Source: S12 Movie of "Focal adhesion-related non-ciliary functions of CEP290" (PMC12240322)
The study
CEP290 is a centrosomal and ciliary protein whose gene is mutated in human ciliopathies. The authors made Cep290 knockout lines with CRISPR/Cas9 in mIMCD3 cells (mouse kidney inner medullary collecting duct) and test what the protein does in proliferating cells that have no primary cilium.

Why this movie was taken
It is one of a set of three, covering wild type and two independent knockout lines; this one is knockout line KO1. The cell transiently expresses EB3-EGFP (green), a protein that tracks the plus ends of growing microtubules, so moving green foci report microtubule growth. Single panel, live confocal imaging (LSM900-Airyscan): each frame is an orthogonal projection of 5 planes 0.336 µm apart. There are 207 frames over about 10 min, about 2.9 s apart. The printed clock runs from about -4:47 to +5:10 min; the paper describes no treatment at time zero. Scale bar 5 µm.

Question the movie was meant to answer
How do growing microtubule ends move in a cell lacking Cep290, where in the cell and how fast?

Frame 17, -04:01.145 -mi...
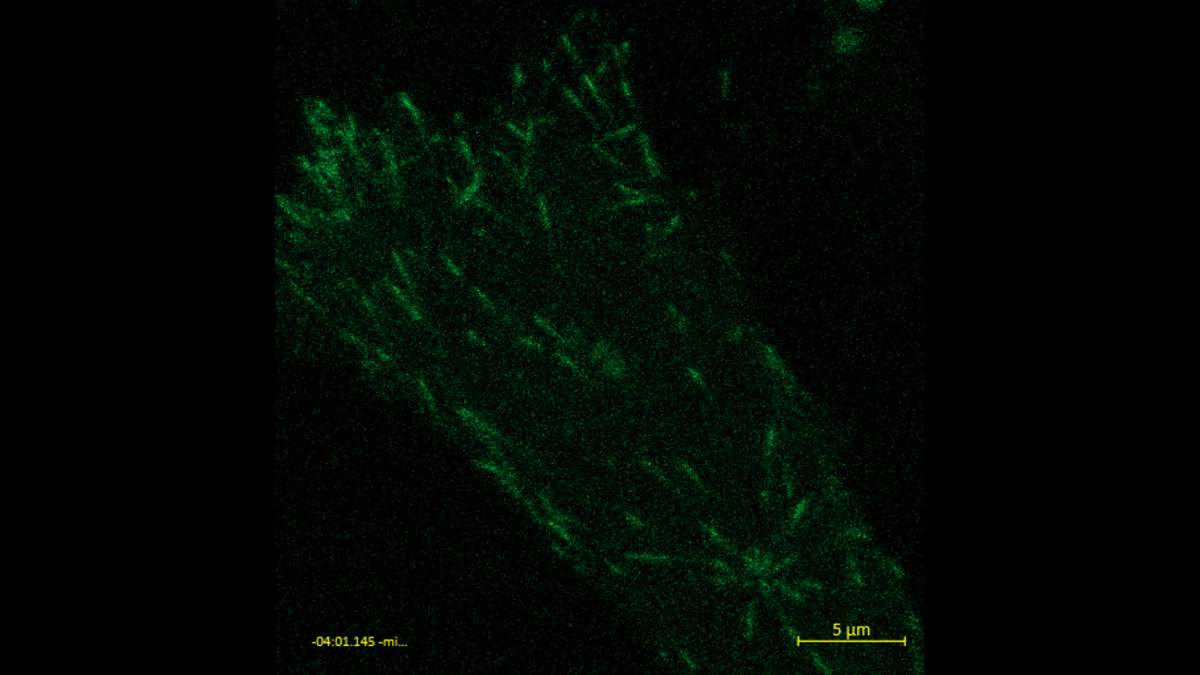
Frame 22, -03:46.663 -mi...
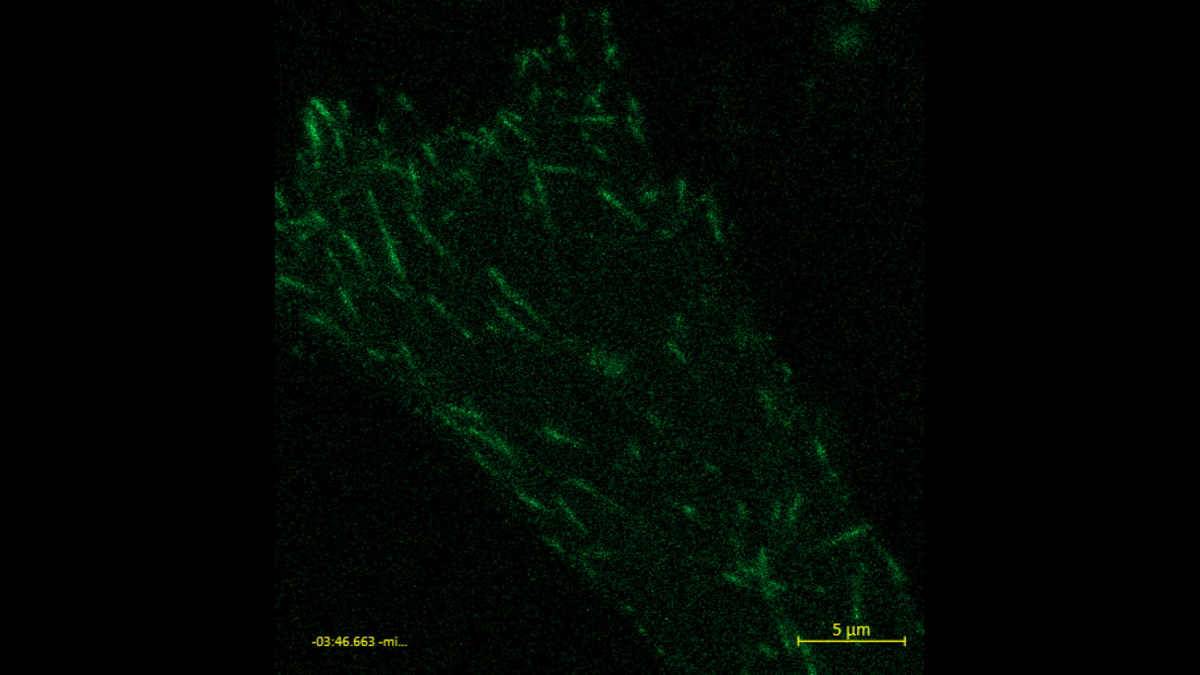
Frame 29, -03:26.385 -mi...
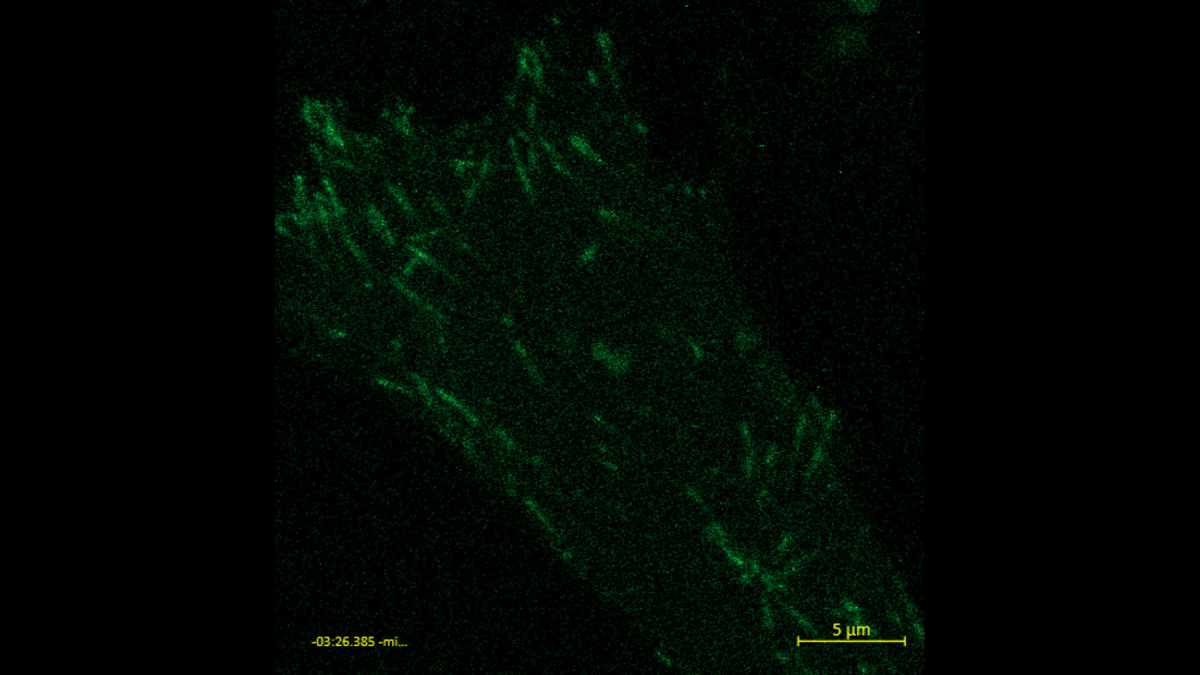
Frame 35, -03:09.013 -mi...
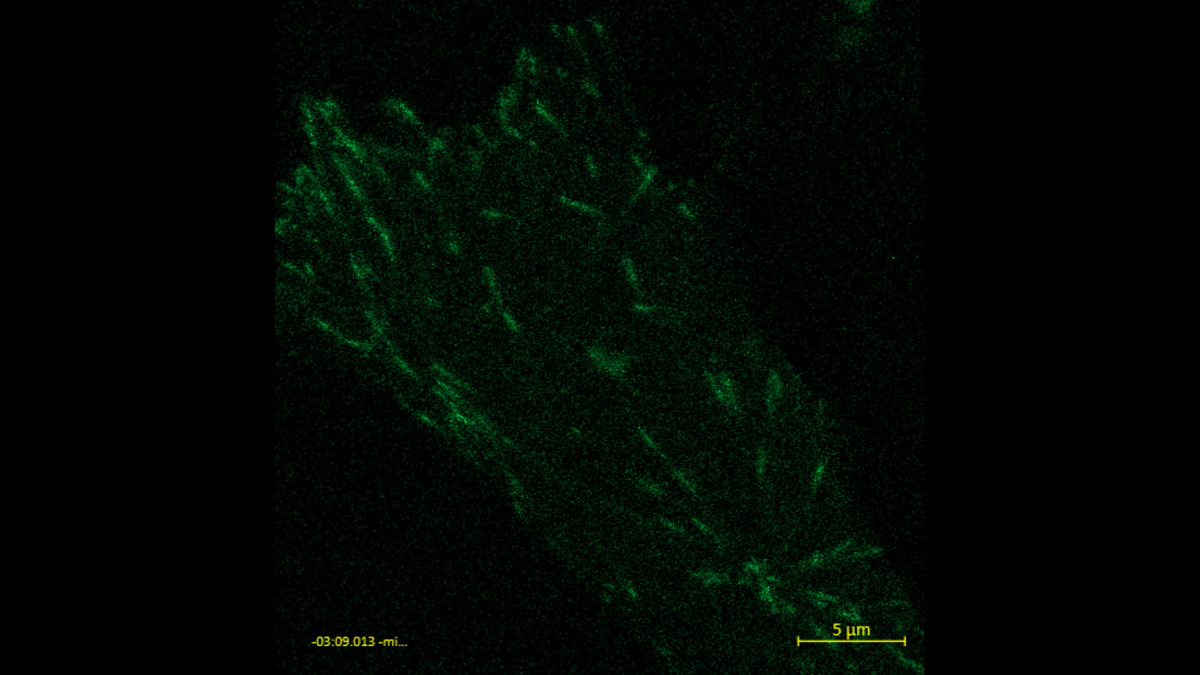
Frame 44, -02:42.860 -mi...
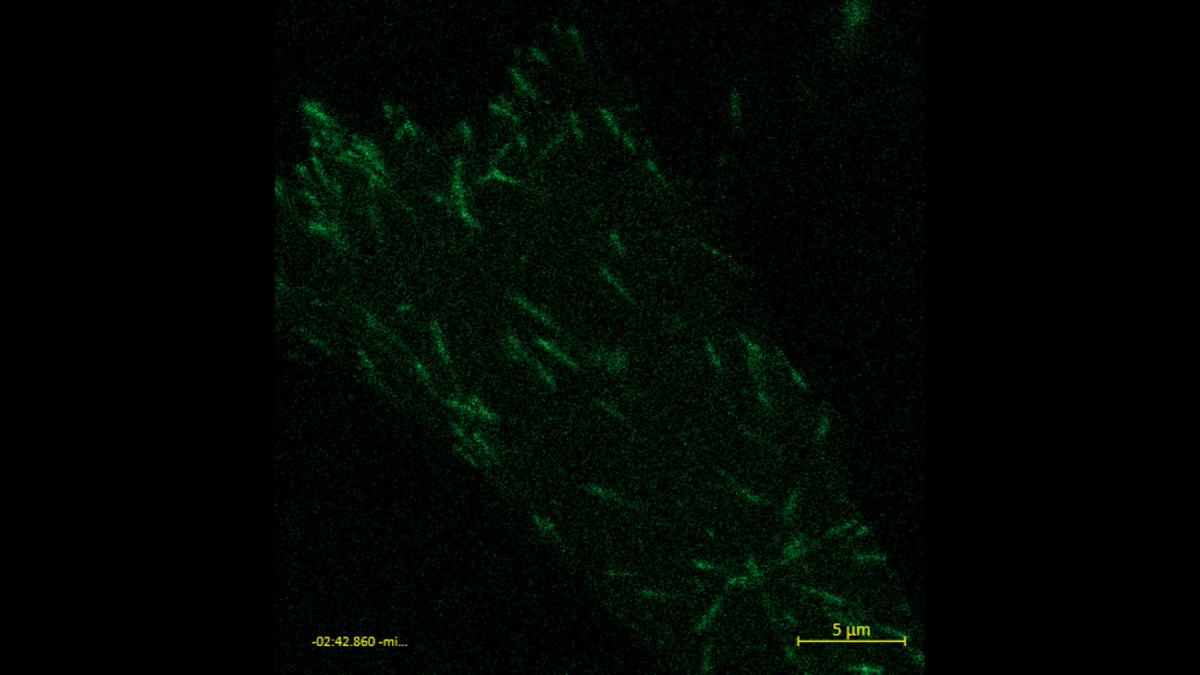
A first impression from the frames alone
Cell territory seems to spread sideways out to an extension first reached by single microtubules. Seen: early comets beyond the margin (about frames 17-65) run singly on a fixed path across a dark gap. From about frame 101 growing ends also occupy ground between the old margin and that path. By frames 165-207 several comets lie roughly 2-4 µm (rough estimate) outside the first-frame margin. The extension itself hardly moves, so the cell body appears to reach it. Known: microtubules can enter thin protrusions ahead of or along with lamellar widening. Inference: the gap fills with lamella, with microtubule entry coming before or accompanying this. The notes treat the region only as a thin extension.

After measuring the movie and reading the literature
Cell edge widens; microtubules fill an existing extension
In one knockout cell filmed for ten minutes, both flanks spread about 1.5 µm sideways while the front drew back, and a thin extension already present at the start went from rare growing microtubules to steady traffic, but the movie does not show that the early microtubules led the spreading.

What drives the spreading cannot be tested here: there is no actin or membrane marker, no perturbation, and one cell per genotype.

The sideways spread itself is real. With moving comets masked, the cytoplasmic haze on the right flank of this one knockout cell advances about 1.5 µm, mostly between frames 65 and 150. It is not drift: the opposite flank also moves outward and the front draws back. The cell widens on 2 of 2 flanks while losing ground in front.

The extension story needs correcting. The extension stands above background in the first 30 frames, joins the margin at its base, and holds a growing end in frames 1-4. It shifts about 1 µm towards the second protrusion and later branches. Comets 2-4 µm outside the first margin do occur late, as the first reader said, but 25 of 32 early detections were already that far out, and 0 of 169 flank detections were. So that distance reflects position along an old extension. What changes is traffic: under one comet per frame before frame 76, almost none in frames 76-105, then 1.5-3.4 per frame, without a matching rise across the cell.

Did microtubules lead? On the flanks the evidence mostly points the other way. Haze precedes the first comet in 66 of 92 right-flank tiles and 84 of 117 left-flank tiles, and in 4 of 4 and 5 of 5 margin segments 0.6 µm out. Against this, on the right the lag is no longer than the usual wait for a comet, and comets come first in a minority of right-flank segments at other distances. In the extension and notch the order reverses with the haze threshold. The outer micrometre stays comet-poor on both flanks from frame 31 on, so it is not simply refilled. The left flank spreads as much with no extension, which argues that the extension is not what drives widening.

The wild-type movie shows a similar sequence: rare comets far out, then a broadening edge with dense traffic. There comets precede measurable haze at the middle threshold but not at the lowest (lower right). KO2 does not show the sequence clearly.

All five figures of the source paper were viewed; only Fig 1E uses this experiment, and it plots EB3 velocity. The nearest known result opened relates EB3 density to new lamella area in HeLa cells; pioneer microtubules are also established. What is left is one more instance of microtubules populating a spreading cell edge.

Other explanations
1. Early single microtubules promote local widening: about 15%. For: comets are in the extension from frame 1 and its base later broadens; in extension/notch comets lead at 40% (28 to 6); in wild type comets lead at 30% (41 to 3 lower right, 116 to 11 top notch). Against: the left flank spreads equally without an extension; extension traffic nearly stops in frames 76-105, while the flank edge advances; wild-type lower-right order vanishes at 20% (19 to 18), suggesting thin cytoplasm is missed. Needed test (membrane marker, microtubule perturbation, many cells) cannot be run here.
2. Focus or height change within the 1.7 µm stack: about 12%. For: five-plane projection, dim rim, thinning haze. Against: ends grow in new ground; comet counts and brightness do not rise overall. No z-data to exclude a contribution.
3. Drift or display scaling: about 2%. Opposite flanks move apart, the left corner stays within about 0.5 µm, thresholds were normalised.
4. Effect of losing Cep290: about 1%. A similar sequence occurs in the 1 wild-type cell; no statistics possible.

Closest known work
Nearest opened: PMC4647183, live EB3 in HeLa, EB3 density cross-correlated with newly generated lamella area, positive peaks at -7, -2.5 and 3 min (12 ROIs). Same question of microtubule entry against edge gain; different cells, no single extension followed.
PMC3404095 (opened): pioneer microtubules in lamellipodia downstream of Rac1; growth statistics, not a flank and extension followed in time.
PMC6823166 (review, opened): protrusive force mostly actin; microtubule growth activates Rac1 and Rac1 promotes pioneer microtubules, so both orders are in print.
PMC5537610 (opened): dynamic microtubules penetrate longer filopodia of rounded prostate cancer cells before pseudopods form.
PMC12709440 (abstract only): model with microtubule tips signalling edge expansion.
Left as new: only this instance, one extension in one Cep290 knockout mIMCD3 cell. My one search for CEP290 with EB3 and spreading found none but the source paper.

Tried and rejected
Centrosome and central-blob drift estimates (comets dominate). Unmasked haze edges (comets contaminate). One haze threshold as a timing test (order reverses in extension, wild type and KO2). Right-flank lag as evidence of exclusion (equals chance wait). My first distance to an outline containing extension haze, which made extension comets look at most 2.5 µm out; corrected to up to 5.2 µm. My first statement that the rim refills near frame 120: true of fixed ground, not of the moving outer 1 µm, where a small rise in frames 121-150 on the right does not last.

